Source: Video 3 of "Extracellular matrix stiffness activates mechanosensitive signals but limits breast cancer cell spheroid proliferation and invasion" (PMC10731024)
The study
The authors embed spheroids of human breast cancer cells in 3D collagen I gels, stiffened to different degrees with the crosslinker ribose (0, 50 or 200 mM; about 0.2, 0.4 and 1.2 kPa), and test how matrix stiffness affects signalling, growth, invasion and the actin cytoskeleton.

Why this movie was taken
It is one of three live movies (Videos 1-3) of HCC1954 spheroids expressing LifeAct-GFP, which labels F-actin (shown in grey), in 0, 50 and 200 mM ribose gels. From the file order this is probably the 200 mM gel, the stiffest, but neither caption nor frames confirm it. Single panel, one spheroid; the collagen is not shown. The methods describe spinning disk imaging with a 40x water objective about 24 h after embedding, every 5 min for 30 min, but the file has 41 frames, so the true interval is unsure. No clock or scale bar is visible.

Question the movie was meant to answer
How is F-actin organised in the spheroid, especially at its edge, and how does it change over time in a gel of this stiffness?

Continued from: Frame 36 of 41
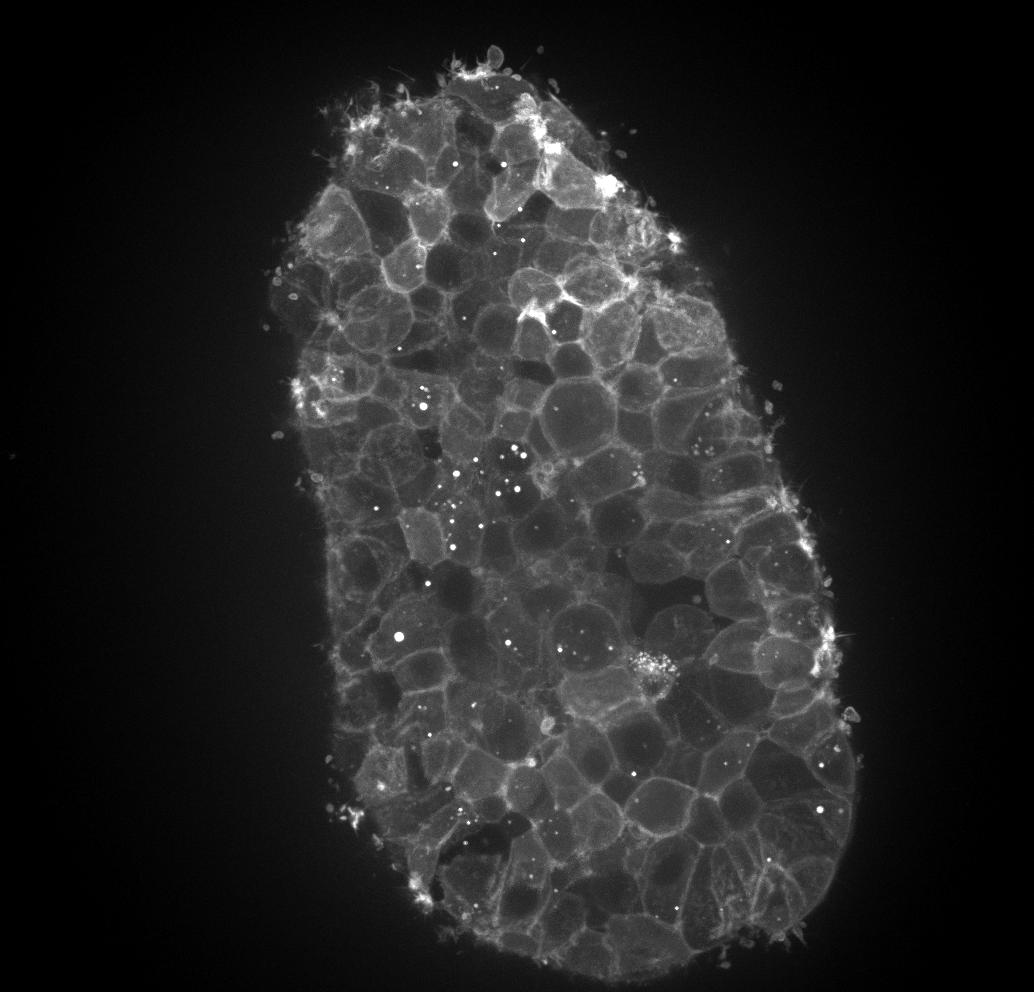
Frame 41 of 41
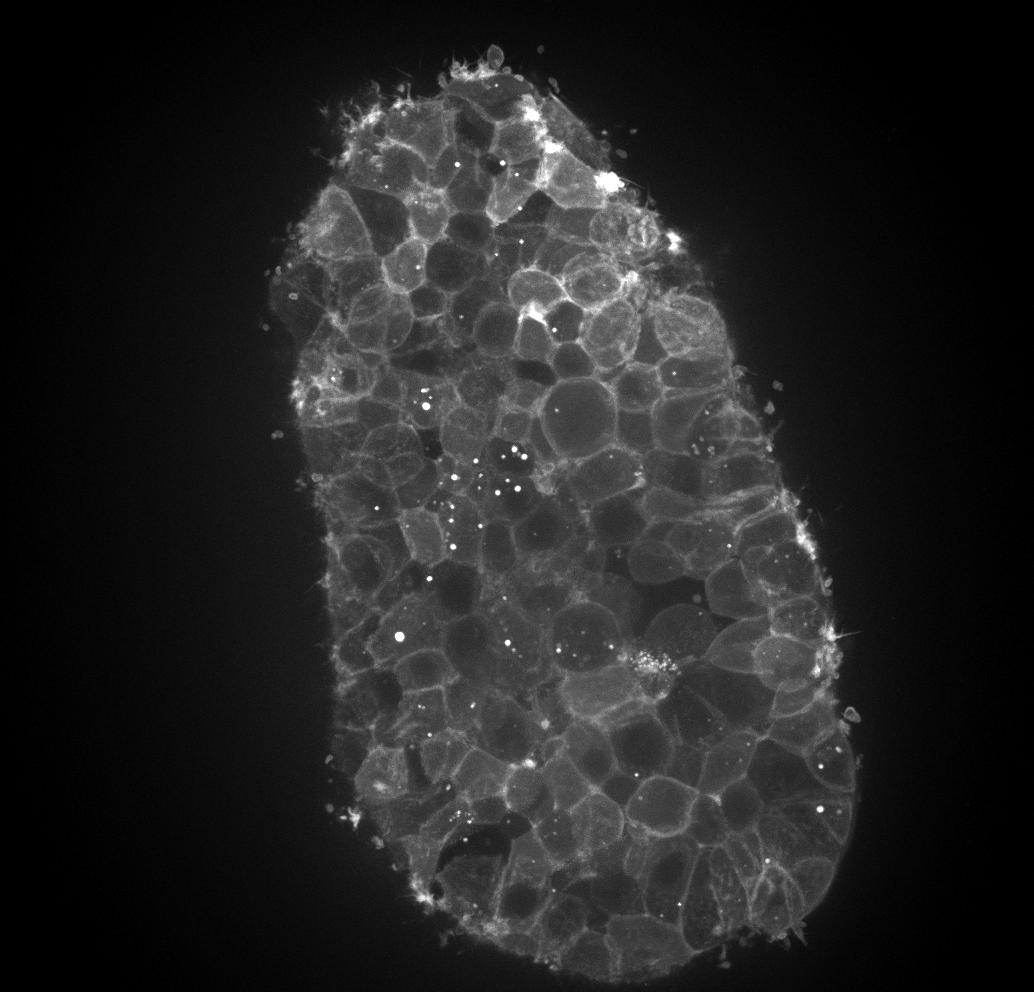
The small-cell group near the upper flank is relaxing part of its reinforcement. The narrow F-actin band where the small dark cell meets the oval cell fades to a thin junction, while the compact wedge on the dark cell's other side persists. The cells stay joined, so if load was passing along these junctions it was brief, probably ending as local filaments disassembled or myosin tension eased. The actin clump at the neighbouring surface cell's inner corner thins and partly disperses, so that gathering was also short-lived.

At the edge, the surface-cell patch behind the tip persists, and the long bundles remain although their outer focus is weak. Just below them, the new edge streak thickens and holds, so actin is now concentrated at a neighbouring site. Farther down that flank, a thin spike extends slightly in the first frames and then keeps its length; no cell body follows.

Across the movie, edge and junctional F-actin repeatedly gathers and disperses within a cohesive spheroid. Apart from a small bulge at the shoulder near the tip, its outline does not advance, and no cell leaves. The large round cells never divide. Whether stiffness causes this behaviour needs matched comparison with the other gels.

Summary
In this HCC1954 spheroid, LifeAct-GFP reports F-actin that outlines cell contacts as a thin cortical mesh and gathers into patches and spikes facing the collagen. Actin assembly, disassembly and probably myosin II pulling keep rearranging it, while the junctions hold the cells together. Times are frame numbers, because the interval is uncertain.

From frames 1 to 11, edge patches frayed while others formed. The focus where long internal bundles reach the surface drew into a compact spot by frame 16, grew to frame 21, stayed bright to 26, spread by 31 and was nearly gone by 36, as new actin streaks formed farther along the edge. The bundles outlasted every stage. Actin built up behind the tip by frame 21, then broke into clumps by 31. Inside, a contact between upper cells on the opposite side gained a dense patch by frame 11 and lost it by 31. Contacts around one small dark cell strengthened up to frame 31, drew into a wedge by 36, and partly relaxed by 41. The spheroid stayed cohesive, and no cell or strand advanced into the gel.

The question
The movie answers this partly. F-actin forms a thin cortical network inside and irregular patches, short spikes and a few radial bundles at the edge, with one lower flank nearly smooth (frame 1). Patches and spikes appear, tighten and disperse (frames 11, 21 and 31), whereas the bundles and most of the outline persist to frame 41. Only the shoulder near the tip shifts outward, by about a sixth of a large round cell's diameter, mostly between frames 21 and 36. The edge is therefore dynamic without invasion over this period.

The two companion spheroids look different: their outlines are more irregular, with cell clusters or isolated cells reaching beyond the main mass. That fits an effect of gel stiffness, but the movie cannot show that stiffness causes it. No gel is confirmed, the collagen is invisible, and each movie is one spheroid. Turnover rates also need the true interval. Interior signal falls by about a tenth, probably bleaching, which is far less than the losses in individual patches; slow movement in depth could still contribute to them.

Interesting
First, one bright surface cell behind the tip loses much of its inward-facing patch by frame 11 and keeps a compact patch at its outer corner through frame 41. It looks polarised toward the matrix at first, but dense actin remains at its upper inner corner and fibres appear along its inner contact by about frame 29, so it is not simply polarising outward. Paxillin labelling with collagen reflection imaging and z-stacks would test whether the outer patch is an adhesion that pulls.

Second, junctional actin around the small dark cell rises and then partly relaxes without separation. This could be a passing tension load, or the start of squeezing that cell out. I am fairly sure of the remodelling and unsure of the cause; myosin and E-cadherin reporters, junction laser cuts and longer imaging would separate these.

Third, the lower large round cell shows a filament fan at frame 1, a cortical patch at 11 and an angular outline by 31, without furrowing. Its cross-section shrinks by roughly 30% over the movie, while another large round cell's grows slightly. It may be an interphase cell changing shape, a mitotically delayed cell, or a cell the focal plane is slowly moving along. I have low confidence in any of these; a histone reporter and z-stacks would decide.

